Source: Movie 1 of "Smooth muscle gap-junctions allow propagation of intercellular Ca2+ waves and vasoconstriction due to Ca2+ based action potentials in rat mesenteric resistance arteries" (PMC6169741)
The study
The authors isolate segments of rat mesenteric artery, stimulate one end locally, and measure calcium and force at both ends to test how signals and constriction travel along the vessel.

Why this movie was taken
It documents the experimental set-up. The artery is threaded over a 50 µm steel rod fixed to the chamber. Short 50 µm wires on force transducers are inserted into the lumen at the downstream (T1, left) and upstream (T2, right) ends, about 3 mm apart. A pipette at T1 ejects 60 mM KCl, which depolarises smooth muscle, for 10 s; bath flow runs from right to left (arrow). Single greyscale transmitted-light view ("Microscopic light on"); brightness is not a calcium readout here. No clock or scale bar is visible in the supplied frames; frame interval and pulse onset are not stated.

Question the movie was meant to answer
Do the artery and wires move when KCl is applied at T1, and where along the segment?

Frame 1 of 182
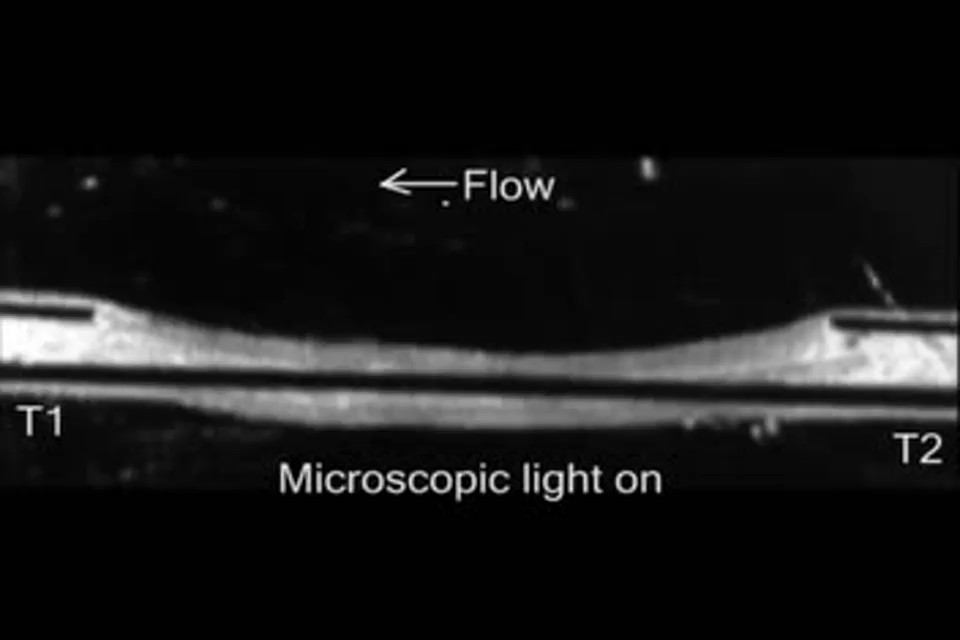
This is a rat mesenteric resistance artery, a vessel whose wall sets blood flow by changing its diameter. Its smooth muscle cells wrap around the lumen, so when they shorten the ring tightens. Gap junctions link these cells to one another, and endothelial cells, if still present here, form a second coupled sheet inside. Raising external potassium to 60 mM should depolarise the muscle cells and open voltage-gated calcium channels. In smooth muscle generally, calcium-calmodulin then activates myosin light chain kinase, and myosin pulls on actin over seconds.

The KCl will be given only at T1, with bath flow carrying it away from T2, so a response at T2 would have to travel through the wall, provided no KCl spreads upstream. In this view, only movement can reveal contraction.

For now the artery appears to be at rest, although one frame cannot measure tone and the pulse onset is not given. At both ends the wall is held open between the fixed rod and a force wire, spread thin enough to transmit more light. Between the wires the unsupported wall tapers to a narrower tube around the rod, with no local constriction at T1. This shape reflects the mounting, and is the baseline for judging any pull on the T1 wire.

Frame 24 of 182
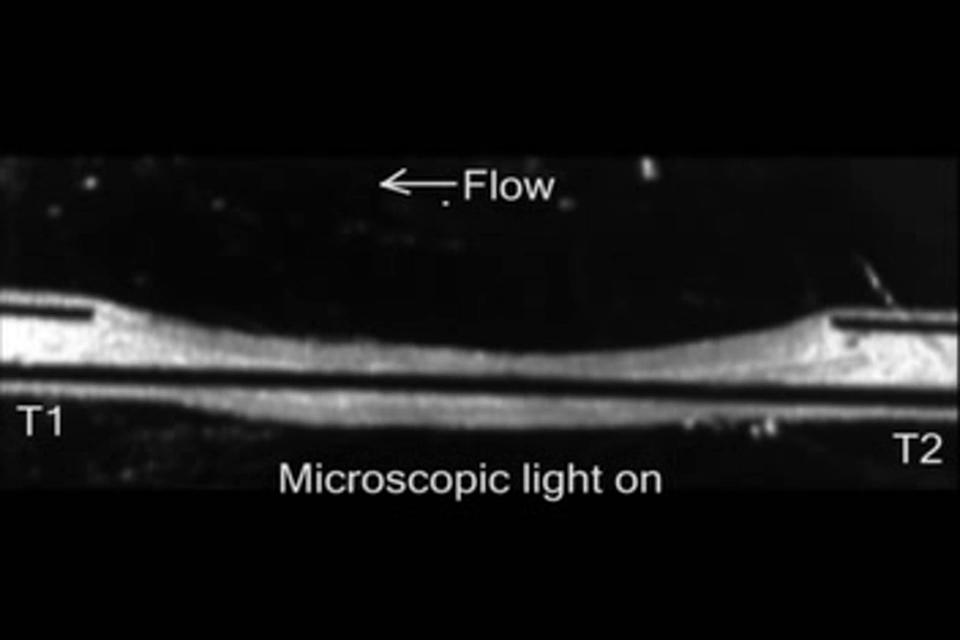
The artery wall stays mechanically quiet over this interval. The gap between rod and wire is unchanged at T1 and T2, and the freer wall between them keeps its outline, so no contraction is visible at either end or along the segment. The muscle cells also show no vasomotion, the rhythmic tightening that rat mesenteric arteries can develop under a constrictor agonist [PMC7418934]; the interval is probably too short to exclude slow cycles. That steadiness gives a clean baseline for judging later movement.

Stillness at the wires does not prove that force is constant. A stiff force wire would let myosin raise tension with little shortening, and how far these wires yield is not yet known. The unsupported wall beside each wire can narrow more freely and may reveal contraction as well. No label marks KCl yet, so this stretch is most likely unstimulated baseline, although a short delay between depolarisation and force would look the same.

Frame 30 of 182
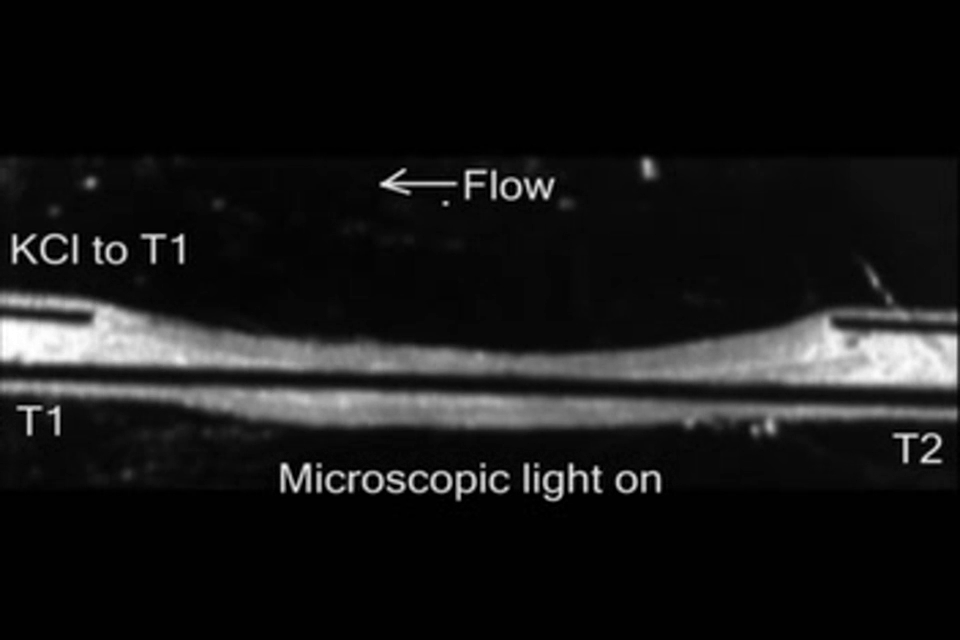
The muscle at T1 is beginning to shorten. The KCl label comes on at frame 25 and the wall stays still for about three more frames. The T1 wire and the wall over it then start toward the rod at frames 28–29, and by frame 30 the distance between wire and rod has fallen by about 6%, far more than the baseline varied.

The lag fits the chain from depolarisation through calcium entry to myosin phosphorylation, plus the time KCl needs to reach the muscle cells, assuming the label marks pulse onset. An inward pull on the wire is what circumferential shortening should produce. A push from the ejected fluid could also nudge the wire, but the rod begins to bend the opposite way, toward the wire, as a ring tightening around both should make it do.

T2 and the wall between the wires hold their shape, so any visible response is still confined to the stimulated end. This does not exclude electrical spread, which would be invisible here.

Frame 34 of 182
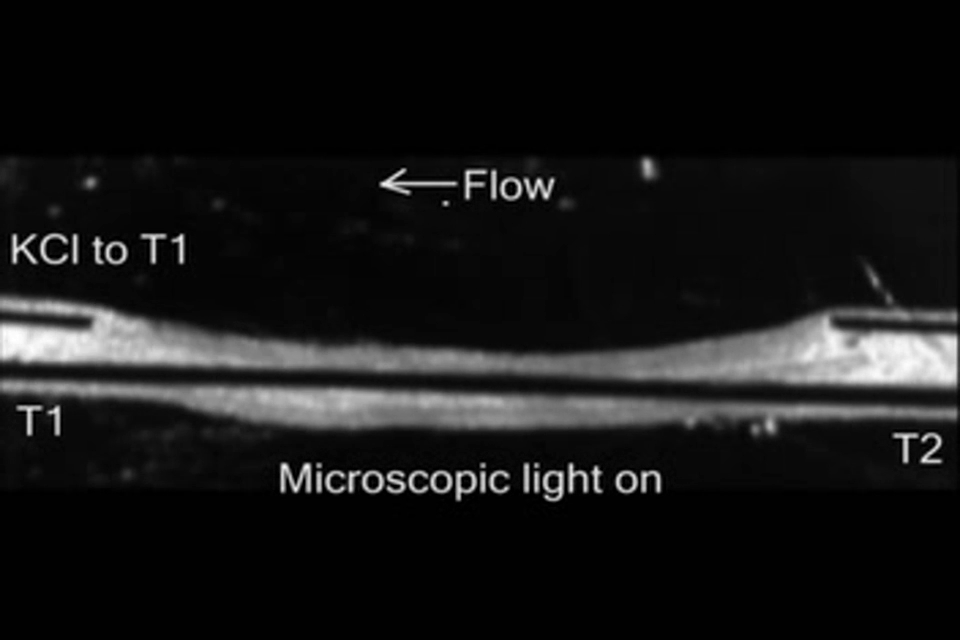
The smooth muscle at T1 is now clearly contracting. The T1 wire moves toward the rod step by step over these frames, cutting the distance between them by roughly a tenth, while the rod bends only slightly to meet it. Steady, progressive motion fits accumulating myosin cross-bridge force as KCl depolarises more muscle cells and calcium enters. A push from the pipette would more likely displace the wire promptly at onset, and would not draw the rod the other way. The wire visibly yields, so the muscle here shortens rather than contracting isometrically.

The unsupported wall just beyond the wire tip is also drawn toward the rod and is now about a tenth narrower than at rest, so the free tube is tightening there too. Its cells may be contracting themselves or simply be pulled by their neighbours. Farther along, on the far side of the rod, the wall starts to bulge slightly, probably as tissue is displaced.

T2 shows no clear change, so visible shortening remains local to the stimulated end.

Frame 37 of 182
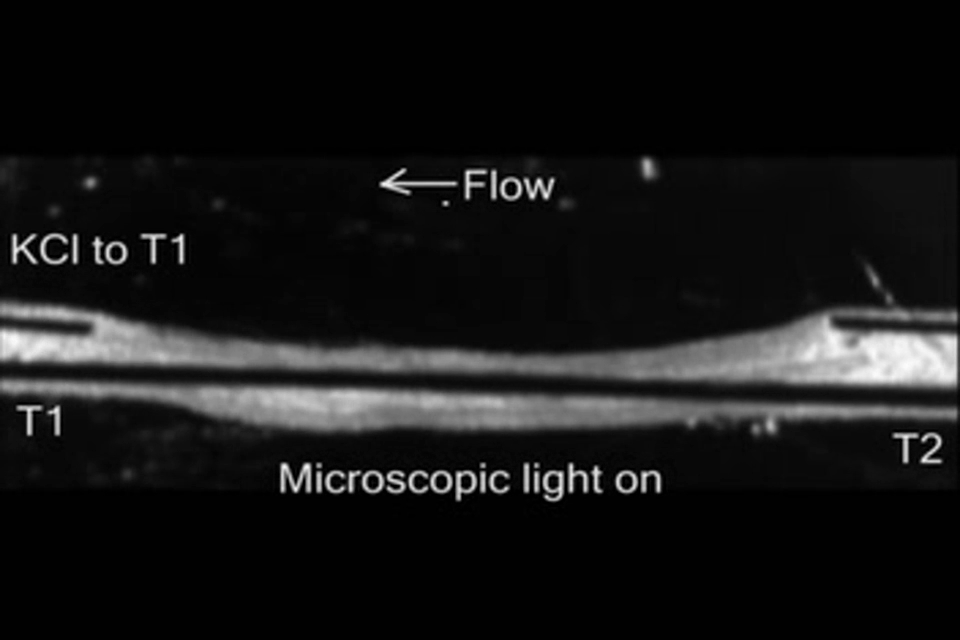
The smooth muscle at T1 is still shortening, with no sign of a plateau. The T1 wire moves toward the rod in every frame, and the gap narrows by roughly another seventh while the rod stays almost fixed. A steady fluid push should settle at a constant displacement, so this continued travel further favours muscle force. Most likely, calcium entry is keeping myosin light chain kinase active and more cross-bridges are being recruited, while the wire gives way under the rising load.

The free wall just past the wire tip is drawn in with it and transmits slightly less light, probably because a shortening muscle layer becomes thicker. Across the rod, the nearby wall bulges a little more steeply, which may be passive reshaping as tissue is redistributed around the rod.

The T2 wire and its surrounding wall remain still. The visible response is therefore confined to the T1 end, although depolarisation or small isometric force could extend farther unseen.

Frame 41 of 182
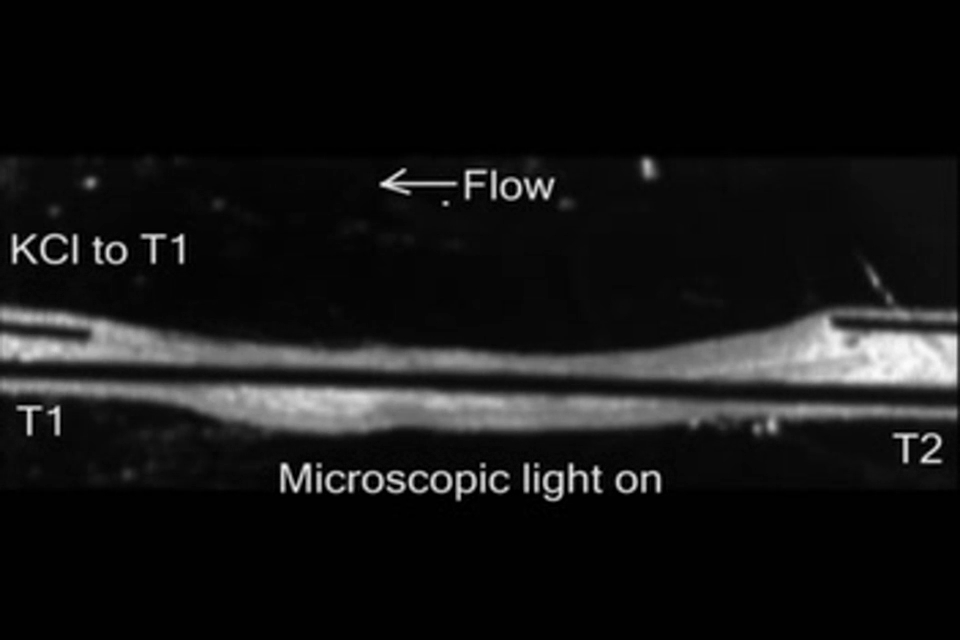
The smooth muscle at T1 is still shortening and pulling harder on its wire. The wire keeps advancing, and the wire-to-rod distance falls by roughly another seventh, to about 60% of its starting value. The rod bows visibly toward the wire, as expected if the contracting ring loads both supports; a fluid push on the wire alone would not explain this well. With no plateau yet, cross-bridge recruitment probably still outpaces myosin dephosphorylation.

The free wall between T1 and mid-segment is reshaping too. Across the rod it bulges a little farther, ending in a clearer shoulder partway toward T2, although the tube there keeps its full width. Small lumps on the wall nearer T2 have also begun to slide lengthwise toward T2. The tightening T1 muscle is therefore probably pushing the free wall along the rod, so the shoulder is better read as passive bunching than as conducted constriction.

The T2 wire scarcely moves, so visible shortening remains in the T1 part of the segment.

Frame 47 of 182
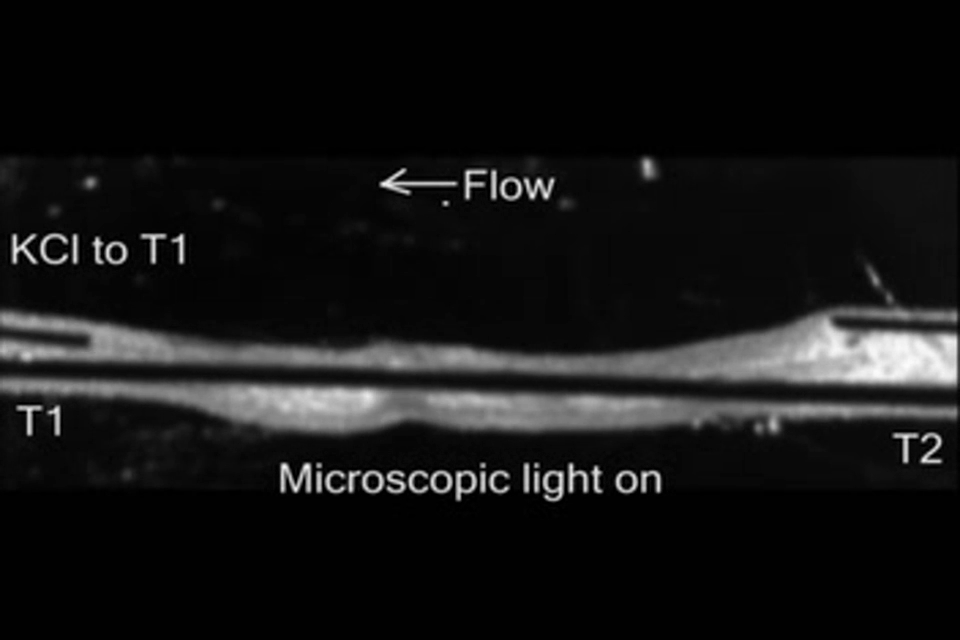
The smooth muscle at T1 is still shortening against its wire. The wire advances steadily and the wire-to-rod distance falls by roughly another fifth, reaching half its starting value, so cross-bridge force still exceeds what the wire can resist. Just past the wire tip, the tissue develops a curved edge, probably a fold where the tightening muscle puckers the inner wall.

Mid-segment, the shoulder has sharpened into a notch, with a matching hump across the rod. One edge moves in as the other moves out and the tube keeps its width, so it kinks sideways rather than constricting as a ring. Lumps on the wall closer to T2 slide farther toward T2 in the same frames. A likely cause is that the contracting T1 end squeezes or pushes wall along the rod, and the compressed free wall buckles. The notch deepens almost in place, so there is no constriction wave travelling toward T2.

The T2 wire shows almost no movement, although electrical spread would not be visible.

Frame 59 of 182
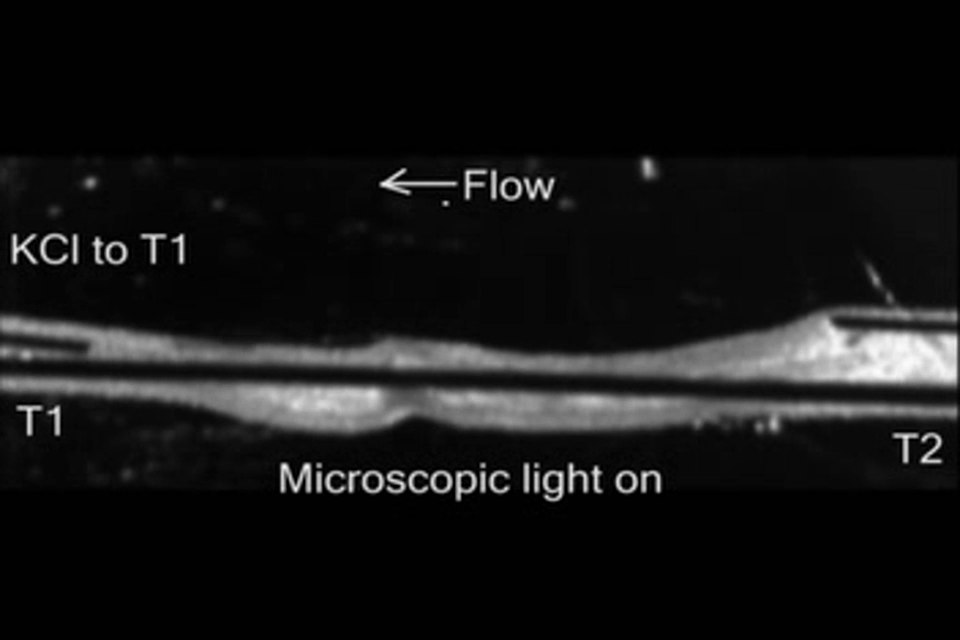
The smooth muscle at T1 is still shortening, but more slowly. The wire-to-rod distance falls by another quarter over twice as many frames as last time, mostly in the first half, leaving under 40% of the starting value and little clear space. Active force may be approaching balance with the deflected wire's resistance, as myosin phosphorylation and dephosphorylation even out. Muscle that has shortened also generates less force in general, so slowing need not mean that calcium is falling.

Beyond the wire tip, narrowing of the free tube deepens and reaches a little farther, but it fades out about a quarter of the way to T2. The tissue there shows finer cross-wise texture, probably puckering by circumferential muscle.

The mid-segment notch deepens and creeps only slightly toward T2. It lies well beyond the narrowed stretch and the tube there keeps its width, so it is probably a passive buckle in compressed wall rather than the edge of contracted muscle. A calcium recording from the same study, apparently of this segment, shows a similar notch with no clear calcium rise there. The T2 wire remains almost still.

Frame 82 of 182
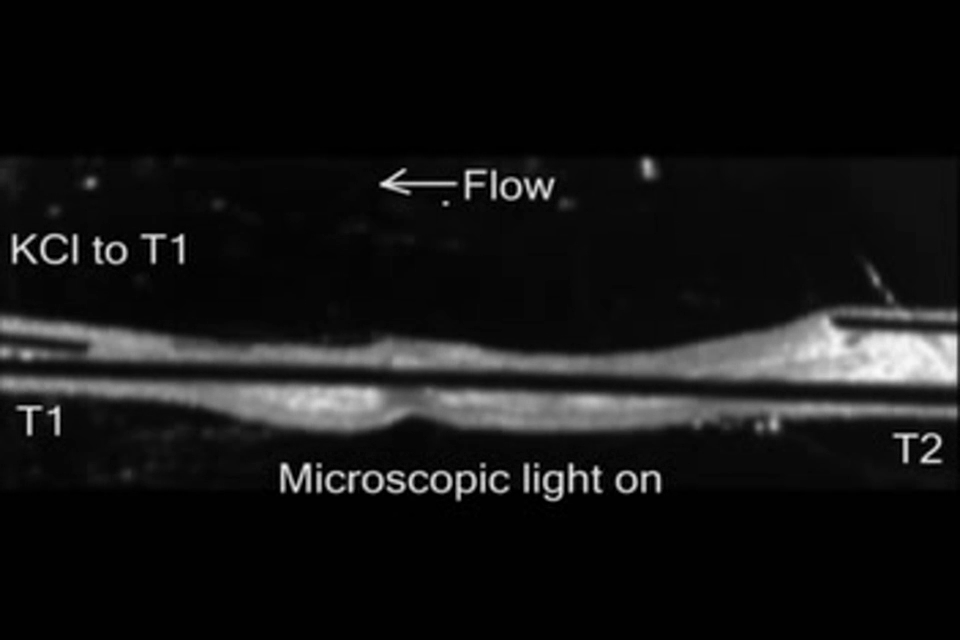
The smooth muscle at T1 reaches its greatest shortening in this interval and then begins to let go. The wire closes on the rod until about frame 66, holds there until about frame 73 at one third of the starting distance, and then backs away, so that by frame 82 it is again about where it was at frame 59. At the turning point the wire and rod nearly touch in this view. The brief hold may therefore be active force in balance with the bent wire, or partly a mechanical stop.

The rod straightens as the wire retreats, so the ring's load on both supports is falling. The "KCl to T1" label remains on, so either muscle force fades while potassium is still high, as when calcium channels inactivate, or the label outlasts the actual ejection. Neither is measured here.

The stepped wall edge past the wire and the mid-segment notch persist almost unchanged, which argues against a constriction travelling along the vessel. The T2 wire remains almost still, but a small isometric response there could go unseen.

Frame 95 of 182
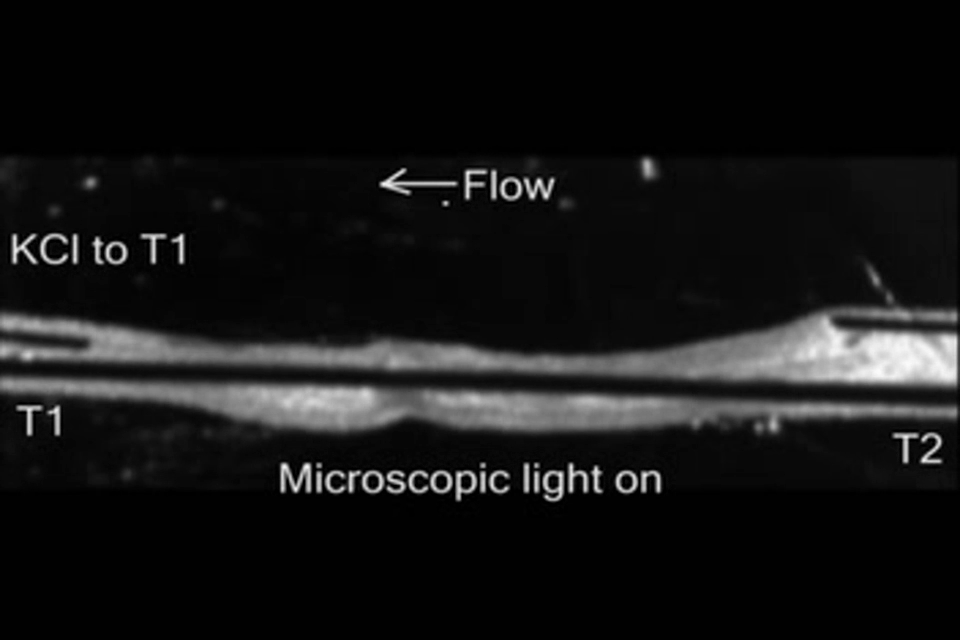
The smooth muscle at T1 keeps relaxing, a little faster than before. The wire backs away from the rod throughout the interval, without a pause at the start, and the wire-to-rod distance grows by nearly a quarter, to about 45% of its starting value. Elastic recoil of the bent wire, helped by the straightening rod, probably reopens the ring as active force falls. Underneath, bath flow may be washing KCl away, so the muscle cells repolarise and calcium channels close; calcium is then removed and myosin phosphatase lowers cross-bridge activity.

The "KCl to T1" label is still on, so it may outlast the 10 s ejection. If KCl persists, channel inactivation could also weaken force; in mouse aorta under strong depolarisation, calcium peaks and then settles to a lower plateau, although force there keeps rising [PMC3499395].

Near T1, the stepped wall edge smooths as puckering eases. The mid-segment notch softens slightly and edges back toward T1, supporting its link to T1 contraction, although it largely persists. The T2 wire still shows almost no movement.

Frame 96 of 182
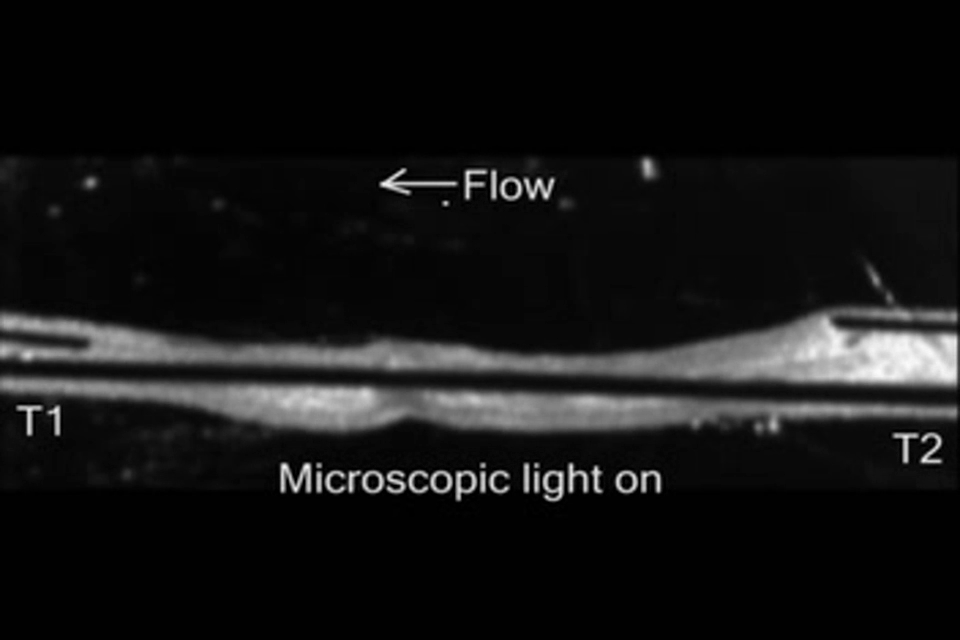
The muscle at T1 does not visibly change over this single frame: the wire drifts outward by no more than its usual step, while the mid-segment notch and T2 hold still. One frame is too short to show a change in the pace of relaxation.

What does change is the "KCl to T1" label, which goes off after 71 frames. If it marked exactly the 10 s ejection, each frame would last about 0.14 s and the T1 muscle would have begun relaxing about 3 s before the pulse ended. That timing is doubtful. In a calcium recording from the same study, apparently of this segment, the same label lasts only 23 frames, yet contraction rises over nearly the same number of frames as here and relaxes only after the label has gone. Either this label outlasts the ejection, or the two movies have different frame intervals.

The cause of the early relaxation, whether washout or fading calcium entry, is therefore open. With KCl off, repolarisation and myosin dephosphorylation should let the ring reopen further.

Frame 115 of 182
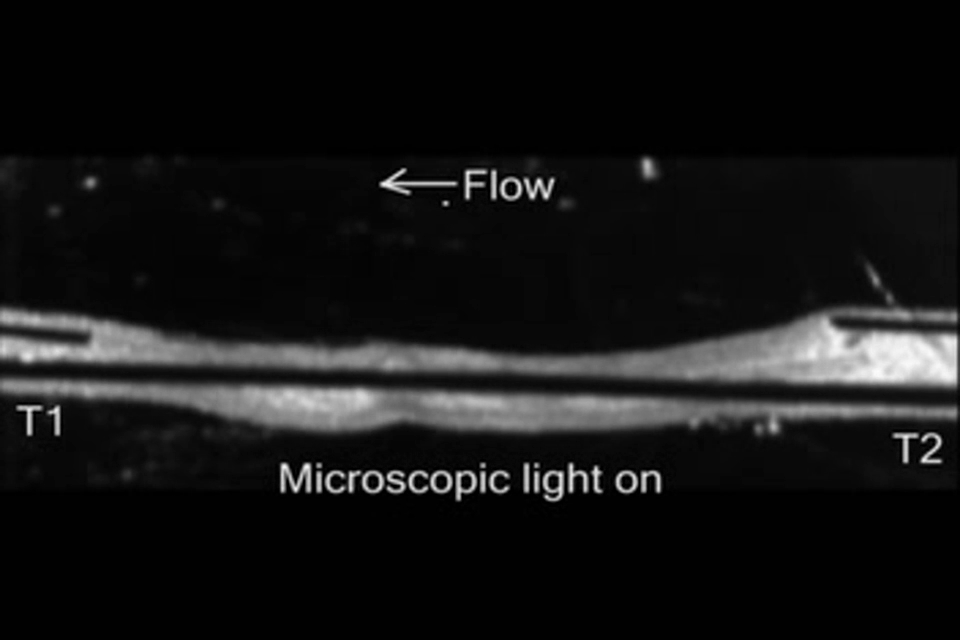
The smooth muscle at T1 keeps relaxing, and the bent wire's elastic recoil reopens the ring. The wire backs away gradually, increasing its distance from the rod by roughly another quarter, without an abrupt jump after the label goes off. If ejection really stopped then, a jet holding the wire inward should have released it promptly; gradual recovery better fits declining muscle force.

Bath flow is probably carrying potassium away, so the cells repolarise and calcium entry falls. Pumps and exchangers then lower calcium, while myosin phosphatase reduces cross-bridge cycling. Both take time, and slowly detaching cross-bridges can sustain force, which would explain why the wire-to-rod distance is still under 60% of its starting value.

Beyond the wire tip, the outer wall lifts with the wire, but a step remains farther along. The mid-segment notch becomes shallower and edges toward T1, further linking this kink to contraction there. The T2 wire stays almost still, so no delayed constriction is visible upstream.

